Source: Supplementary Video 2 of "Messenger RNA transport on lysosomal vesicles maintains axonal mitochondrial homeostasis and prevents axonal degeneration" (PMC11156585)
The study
The authors use human iPSC-derived cortical-like neurons (i3Neurons) and mouse neurons to study lysosome-related vesicles and mRNAs in axons, comparing wild type with knockouts of BORC, a complex that links lysosomes to kinesin motors.

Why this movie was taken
It images one mRNA and lysosome-related vesicles together, live, in a wild-type i3Neuron axon, grown 25 days on a glass coverslip. RPS27A (a ribosomal protein mRNA) carries 24 PP7 stem-loops, which bind PP7 coat protein fused to HaloTags and labelled with JF646 dye (magenta). LAMP1-mNeonGreen (LAMP1-NG, green) marks lysosome-related vesicles. Three stacked panels show the same field: RPS27A, LAMP1-NG and merge (overlap looks white). White arrowheads were added by the authors; their meaning is not explained. Spinning-disk confocal, described as a one-minute recording (200 ms exposure, no delay between images); the file repeats many frames. No clock or scale bar is visible. Axon orientation is unknown, so left and right cannot be assigned to cell body or axon tip.

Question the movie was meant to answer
How do the RPS27A mRNA and LAMP1 signals behave over time in the axon, and how do they relate to each other?

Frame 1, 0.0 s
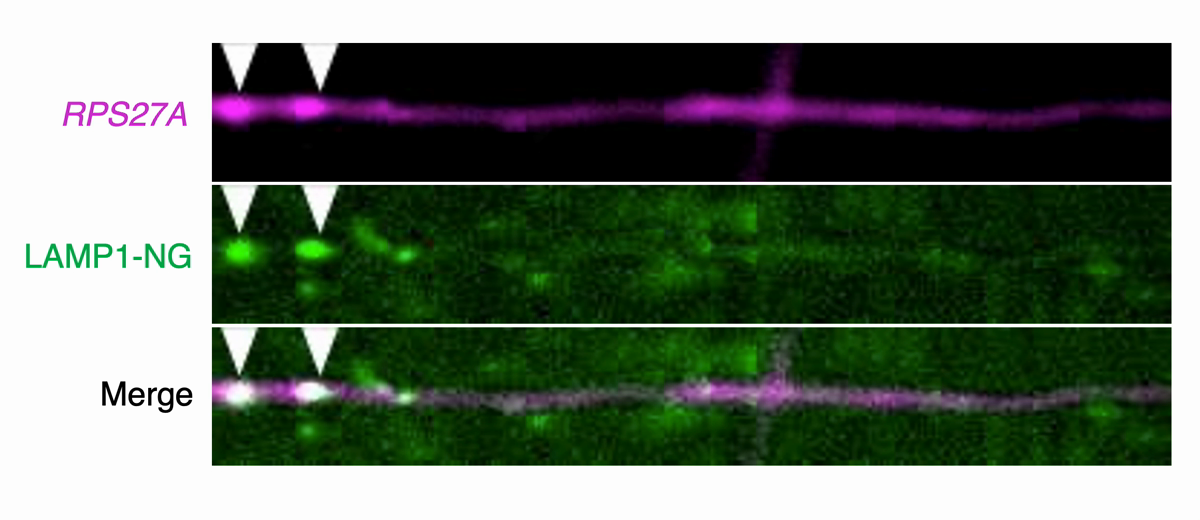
The axon must supply ribosomes and mitochondria far from the nucleus, and one way to do so is to ship mRNAs for local translation; mRNAs for ribosomal proteins are among those enriched in axons (PMC6915326). Lysosome-related vesicles also travel there on microtubules; in other work BORC recruits the GTPase ARL8, which couples them to kinesin-1 and kinesin-3 for outward transport (PMC7478246), while dynein brings vesicles back. RNA granules have been seen riding on such vesicles in other neurons (PMC6890474), so this wild-type axon can test whether RPS27A mRNA, encoding a ribosomal protein, does the same. Shared motion would be far stronger evidence than overlap in one image.

At the start, RPS27A signal is concentrated at two sites in the axon, and each coincides with a strong LAMP1 vesicle, both marked by arrowheads. At this resolution they could be attached or merely closer than the optics can separate. The fainter RPS27A signal filling the axon, and the neurite crossing it, is probably mostly unbound coat protein, so only local peaks suggest mRNA granules. Just beyond the marked pair, a smaller LAMP1 spot has no matching RPS27A peak, suggesting that not every vesicle carries detectable amounts of this mRNA. Conversely, RPS27A signal is raised along a stretch near the crossing where LAMP1 is only faint, probably reflecting a thicker axon there. Whether anything is moving cannot yet be judged.

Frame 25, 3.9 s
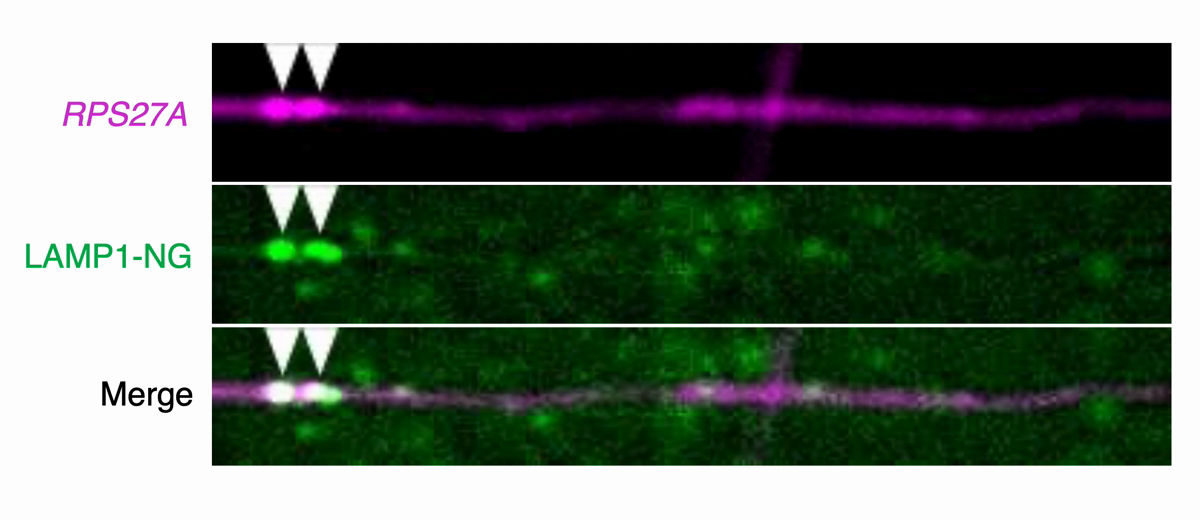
The axon is now moving RPS27A mRNA and a LAMP1 vesicle together. The outer marked vesicle runs along the axon toward its marked neighbour and then slows as it nears it, and its RPS27A peak keeps pace, so the gap between the two pairs shrinks by roughly half. Chance overlap would probably have come apart over this distance, so the mRNA is probably tethered to the vesicle, although two cargoes sharing a motor could look the same. The directed run fits microtubule motor transport better than diffusion. The neighbouring pair hardly moves, perhaps because it is anchored or its motors are inactive or opposed.

The smaller LAMP1 vesicle runs the opposite way and reaches this paused pair, where the LAMP1 signal becomes elongated. Axonal microtubules generally point plus-end outward, so the opposing runs probably use kinesin and dynein, but which is which is unknown. Contact here does not show fusion.

Farther along, a dim LAMP1 vesicle appears at the crossing and runs down the axon in the marked vesicle's direction. Neither it nor the opposing vesicle brings a clear RPS27A peak, so moving vesicles differ in their mRNA load whichever way they go.

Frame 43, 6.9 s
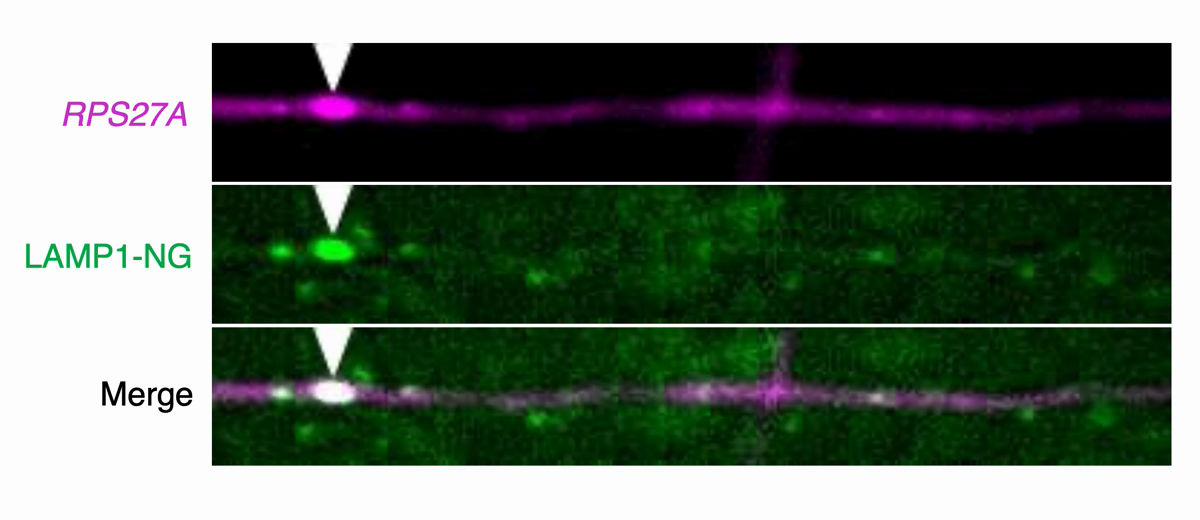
The axon brings its two RPS27A–LAMP1 pairs together while a third vesicle appears to slip past them. The travelling pair closes the remaining gap and reaches its paused neighbour, so both signals merge into one strong spot. The mRNA stays with LAMP1 throughout, which strengthens the case for tethering. The joined spot then shifts a little further the same way, leaving no obvious pair behind. The paused pair has probably begun moving too, perhaps pulled along or with its own motors engaged, though the overlap hides which vesicle moves.

The small LAMP1 vesicle most likely emerges on the far side, having continued its opposing run. The elongated LAMP1 signal trails that way before a separate spot appears. Passing on neighbouring microtubule tracks would explain this without fusion, although budding from the cluster is possible. A faint RPS27A peak now coincides with it, so it may carry a small mRNA load, although slight bleed-through of its LAMP1 signal could look the same. Beyond the crossing, the dim LAMP1 runner continues along the axon, still without a detectable RPS27A peak. Whether the marked vesicles fused or merely overlap cannot be resolved.

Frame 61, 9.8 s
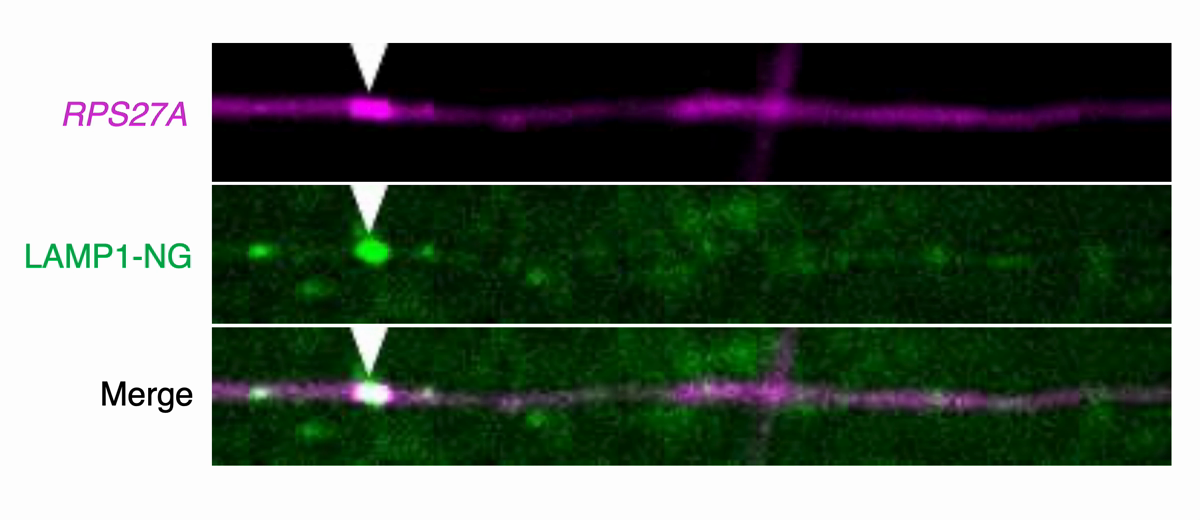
The axon now carries the joined RPS27A–LAMP1 spot onward as one unit, in the direction of the incoming pair's earlier run. It advances gradually by about its own length, and the mRNA peak stays on the LAMP1 peak, as expected if the mRNA is tethered to vesicles. The formerly paused pair leaves nothing behind, so its vesicle has most likely been moving too, whether towed or driven by its own motors. The LAMP1 signal becomes shorter and rounder, so the vesicles probably overlap more closely. That fits close docking or fusion, but also two vesicles side by side below the resolution limit.

A dim vesicle ahead of the joined spot creeps the same way at about half its pace, so the gap narrows. A faint RPS27A peak shifts with it, so even this weak vesicle appears to carry the mRNA; its LAMP1 is too dim for bleed-through to explain that easily. The small opposing vesicle moves farther the opposite way, then pauses. Its faint RPS27A peak shifts and stops with it, consistent with a small mRNA load, though some bleed-through is possible. Motor activity therefore differs among neighbouring vesicles, perhaps through different motor sets or local obstacles.

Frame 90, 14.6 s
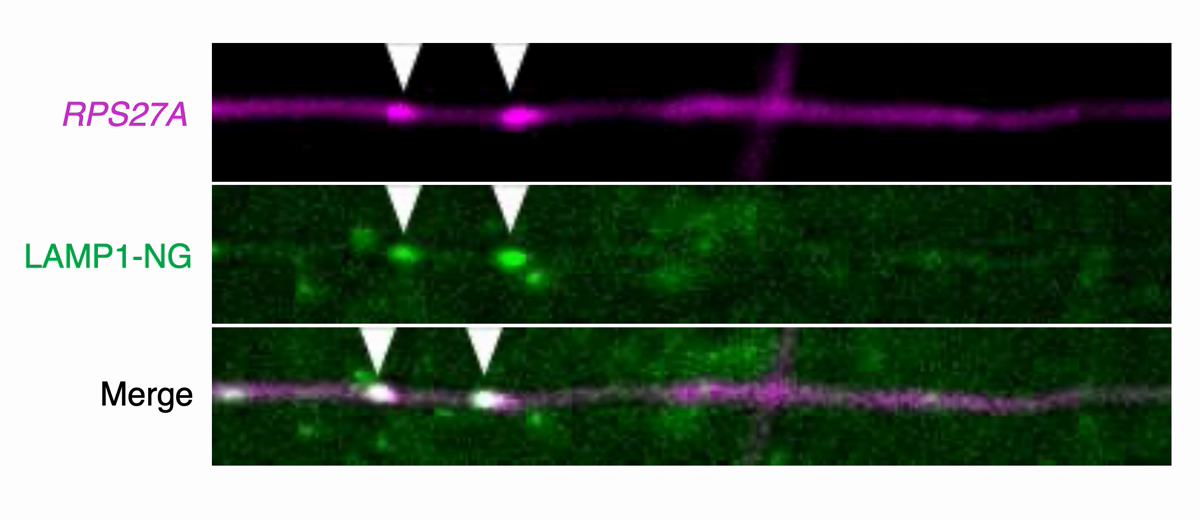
The axon now separates the joined spot into two RPS27A–LAMP1 pairs, so its vesicles had most likely been side by side or loosely docked rather than fused, although fission after a brief fusion is possible. One pair leaves at once and runs steadily onward in the same direction, while the other stays put for about three seconds before following. The late start suggests that each vesicle has its own motors, which weakens the idea of towing. Which pair came in first cannot be told.

RPS27A mRNA divides with the vesicles and stays with each through pausing and running, strong support for tethering. The dim RPS27A–LAMP1 vesicle ahead speeds up and runs just before the leader, then the leader reaches it at about 13 s and the two can no longer be separated. The leader's mRNA afterwards stretches slightly ahead of LAMP1; the dim vesicle's own mRNA probably contributes, as could RPS27A being captured a moment after LAMP1. A dim LAMP1 patch beside the trailing pair, without an RPS27A peak, stays behind when that pair moves off. The small vesicle resumes its opposite run, so traffic remains bidirectional.

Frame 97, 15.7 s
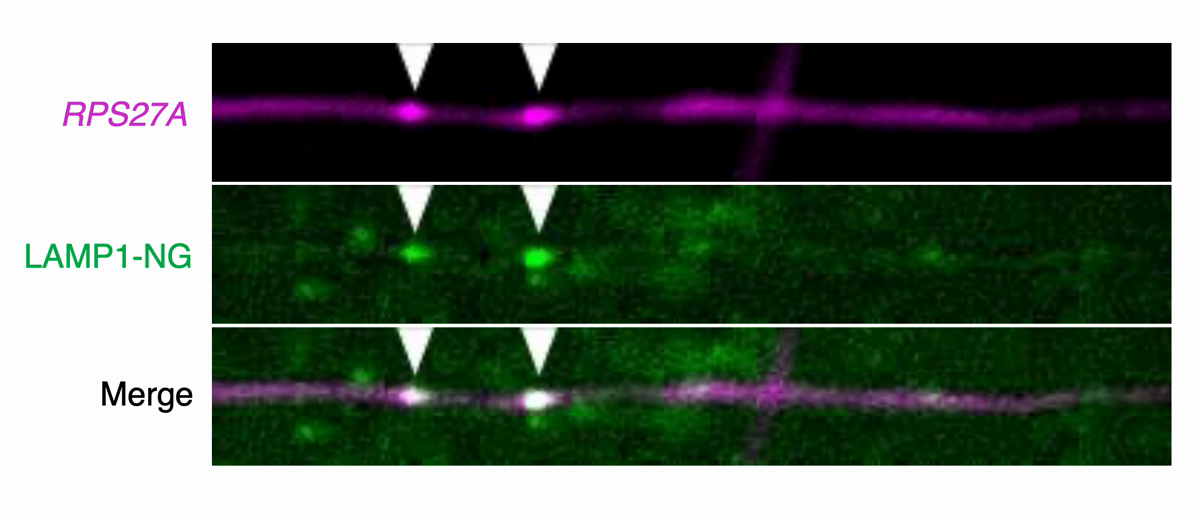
The axon keeps carrying both RPS27A–LAMP1 pairs in the same direction. The leader moves roughly twice as far as the trailing pair, so their gap widens. Unequal steps fit independent motors on each vesicle and make towing less likely still, though one short step cannot establish a lasting speed difference.

Each mRNA peak travels with its vesicle. The leader's forward mRNA offset almost disappears, perhaps because the dim vesicle it caught is now fully overlapped, while the trailing pair's mRNA lies slightly behind LAMP1. That small lag was already present on the paused pair at the start, so it did not arise from motion. A fixed shift between the two images could cause it, and so could a granule sitting to one side of its vesicle; neither suggests that the mRNA is coming loose.

The leader draws level with a small LAMP1 spot beside the axon that lacks RPS27A and barely moves, so it is probably not shared cargo. The dim patch beside the trailing pair also stays behind. The small opposing vesicle is no longer visible and has probably left the field.

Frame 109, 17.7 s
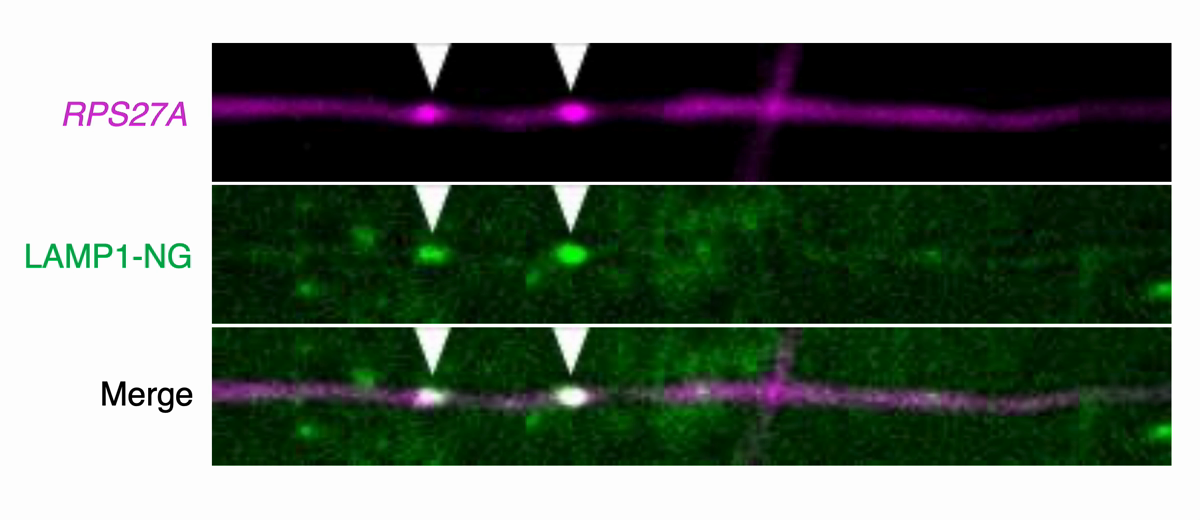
The axon keeps both RPS27A-LAMP1 pairs running in the same direction, and the leader again covers about twice the trailing pair's distance in each of two successive steps. The difference first seen in one short step has therefore lasted, which makes independent motors on each vesicle more likely and steady towing unlikely. Both pairs share the same axon, so the slower one probably has fewer engaged motors, a different kinesin–dynein balance or more drag; the movie cannot separate these.

Each mRNA stays with its own vesicle and leaves no peak at its former position, as expected for tethered cargo. The trailing mRNA remains slightly behind LAMP1 while the leader's sits level or marginally ahead. A short delay between channels would push the faster pair's mRNA further forward, so together with a small fixed shift it could produce both offsets without any movement of the granules on their vesicles.

The leader passes the nearly stationary LAMP1 spot, confirming that it was a neighbour and not cargo. A LAMP1 spot newly visible far ahead lies off the axon without RPS27A, probably in another, unlabelled process.

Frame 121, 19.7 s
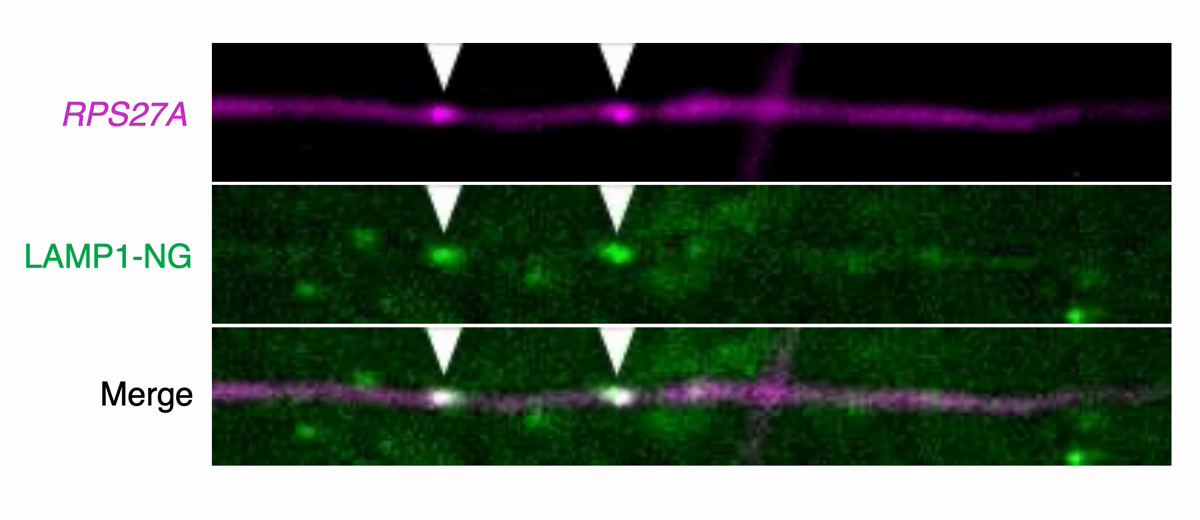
The axon keeps moving both RPS27A-LAMP1 pairs in the same direction, but the trailing pair has slowed while the leader runs on at an almost steady pace. The leader now covers about four times the trailing pair's distance, rather than twice. The trailing pair barely advances at first, then picks up slightly. Its speed is therefore not a fixed property of the vesicle. Its motors probably engage and release intermittently, or dynein and kinesin briefly oppose each other, though a local obstacle could also slow it. The leader's uninterrupted run makes towing still less plausible.

Each mRNA follows its own vesicle, slow or fast, as tethering predicts. The small offsets persist, with the trailing mRNA just behind LAMP1 and the leader's just ahead, but remain near the resolution limit.

The off-axon LAMP1 spot, if it is one vesicle, makes a fast run the opposite way and then nearly stops. It carries no RPS27A peak, and its path outside this axon supports a separate, unlabelled process.

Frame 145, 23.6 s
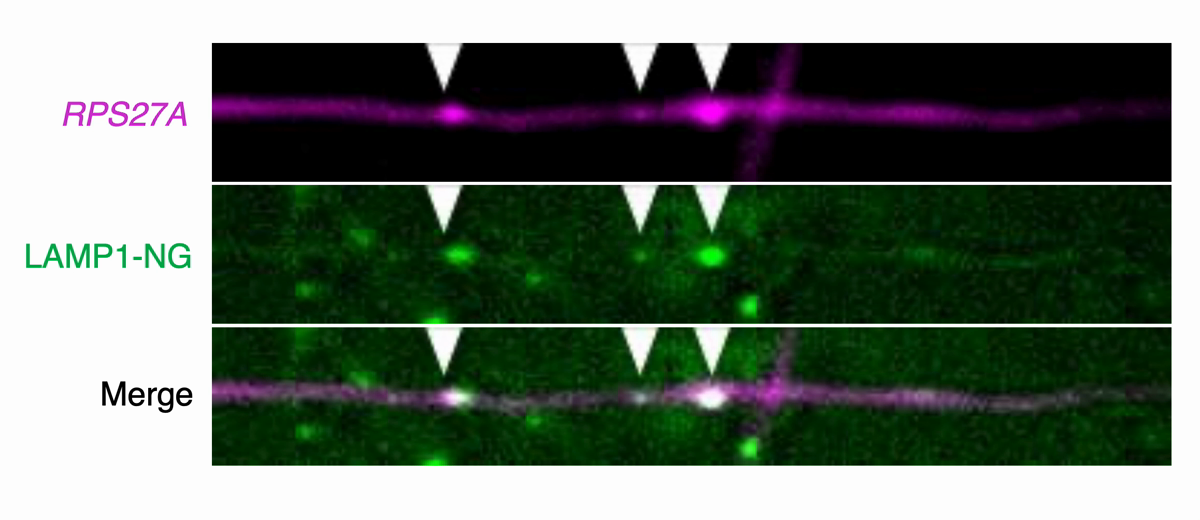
The axon now resolves a small RPS27A-LAMP1 pair just behind the leader, first distinct at about 21 s. It follows the leader's direction at about a third of its speed. The leader had caught a dim RPS27A-LAMP1 vesicle on its way, so the small pair is probably that vesicle, carried along unresolved and now left behind, although overtaking another slow vesicle here would look the same. Its faint mRNA peak moves with weak LAMP1, extending co-transport to a dimmer vesicle.

The leader runs on into the thickened stretch before the crossing and passes a nearly stationary LAMP1 vesicle there. That resident vesicle brings no distinct RPS27A peak. The leader looks stronger in RPS27A mainly because the thicker axon adds its own signal, so a larger mRNA load is not shown.

The trailing pair edges forward, then nearly stalls with its mRNA still slightly behind LAMP1, whereas the leader's forward offset shrinks. The stalled pair keeps about the same lag that it had while running, so detachment is unlikely. A mobile LAMP1 vesicle appears off this axon, beside the crossing neurite, without an RPS27A peak.

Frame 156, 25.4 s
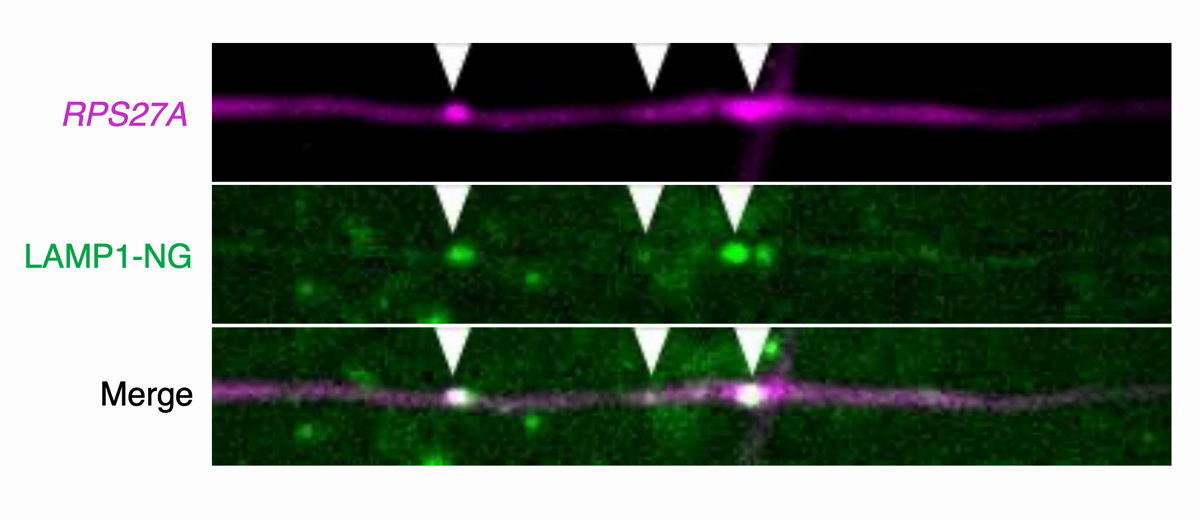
The axon carries the leading RPS27A-LAMP1 pair up to the crossing, still well ahead of the others. The small pair behind it keeps creeping the same way at about a quarter of that speed, though it is now barely above background. The trailing pair stays almost stalled, and its mRNA remains close to LAMP1; the small changes in their offset are no larger than its usual jitter. The LAMP1-only panel seems to lag the other two here, so its apparent offset from the leader's mRNA is not separation; the merge shows them together.

The vesicle seen beside the crossing neurite moves along that neurite's path, reaching the axon just ahead of the leader and then emerging on the other side. It probably belongs to the crossing neurite, with its own motors and microtubules. It overlaps the axon's RPS27A signal briefly but takes no mRNA peak away, showing how chance overlap differs from sustained co-transport. The leader's elongated mRNA signal probably includes signal from the crossing, so it does not show a larger load.

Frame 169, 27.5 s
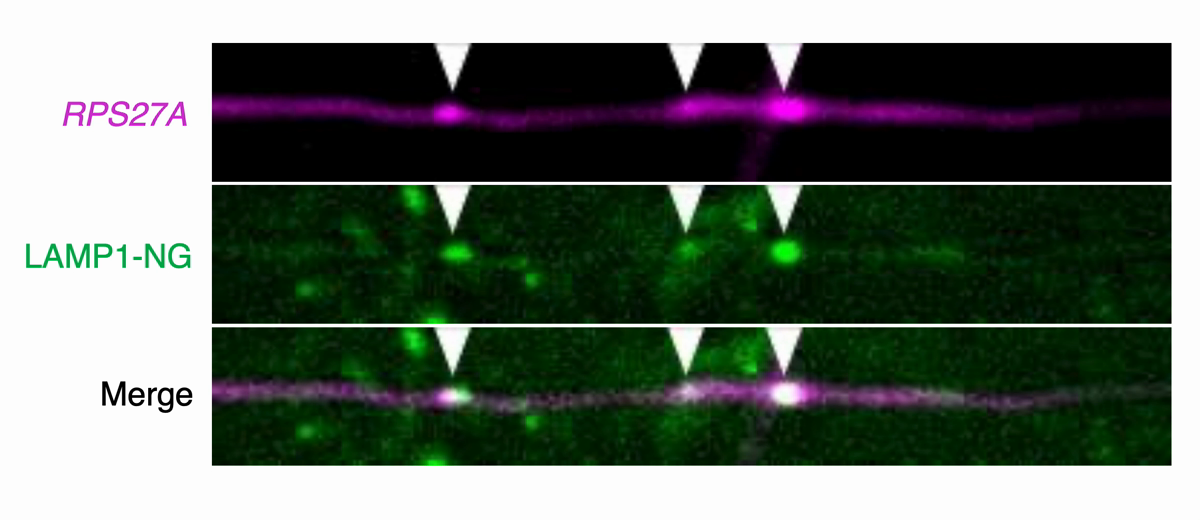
The axon moves its leading RPS27A-LAMP1 pair through the crossing in a slow-then-fast run: the leader barely advances at first, then picks up and emerges just beyond the crossing. A local obstacle or denser microtubules there could cause the slowing, but so could motors releasing and re-engaging. The leader's mRNA moves past the crossing on its vesicle, so the strong peak is mainly its own cargo, not signal from the other neurite.

The small pair speeds up in the same interval, outpacing the slowed leader in the first step and covering nearly its distance overall, so its earlier creep was only a temporary state. Its mRNA and LAMP1 signals move together and become clearer as it approaches the resident LAMP1 vesicle in the thicker axon, though both that vesicle and the RPS27A background there may add signal.

The trailing pair remains stalled. Its mRNA and LAMP1 both slip slightly backward and partly recover, so the pair jitters as a unit, with mRNA again just behind LAMP1. The crossing vesicle leaves along its own neurite without an RPS27A peak, supporting chance overlap.

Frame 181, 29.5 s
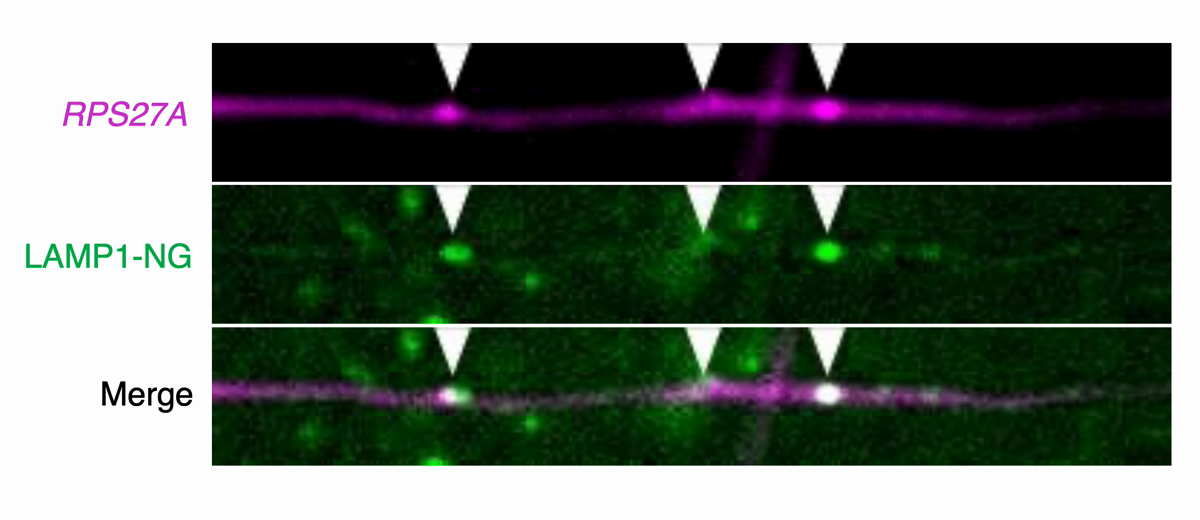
The axon carries the leading RPS27A-LAMP1 pair clear of the crossing, quickly at first and then more slowly. Its compact mRNA peak stays centred on its vesicle, while RPS27A at the crossing falls to the level of the neighbouring axon. Most of the strong peak seen there was therefore travelling cargo, as tethering predicts, with the background left in place.

The small pair behaves the other way round: it barely advances, then shifts forward at least as far as the leader in the second step. These opposite changes of pace fit independent motor engagement on each vesicle rather than a pull shared between them. Its brief halt is at the resident LAMP1 vesicle, which stays in place when the mRNA peak moves on, so crowding may have held it up. Its own LAMP1 then falls nearly to background, so this co-movement is less certain than the leader's.

The trailing pair remains stalled. Its mRNA wavers slightly but stays just behind LAMP1, without separating, so attachment does not seem to require movement. Faint LAMP1 ahead of the leader lacks a distinct RPS27A peak and is too weak to track.

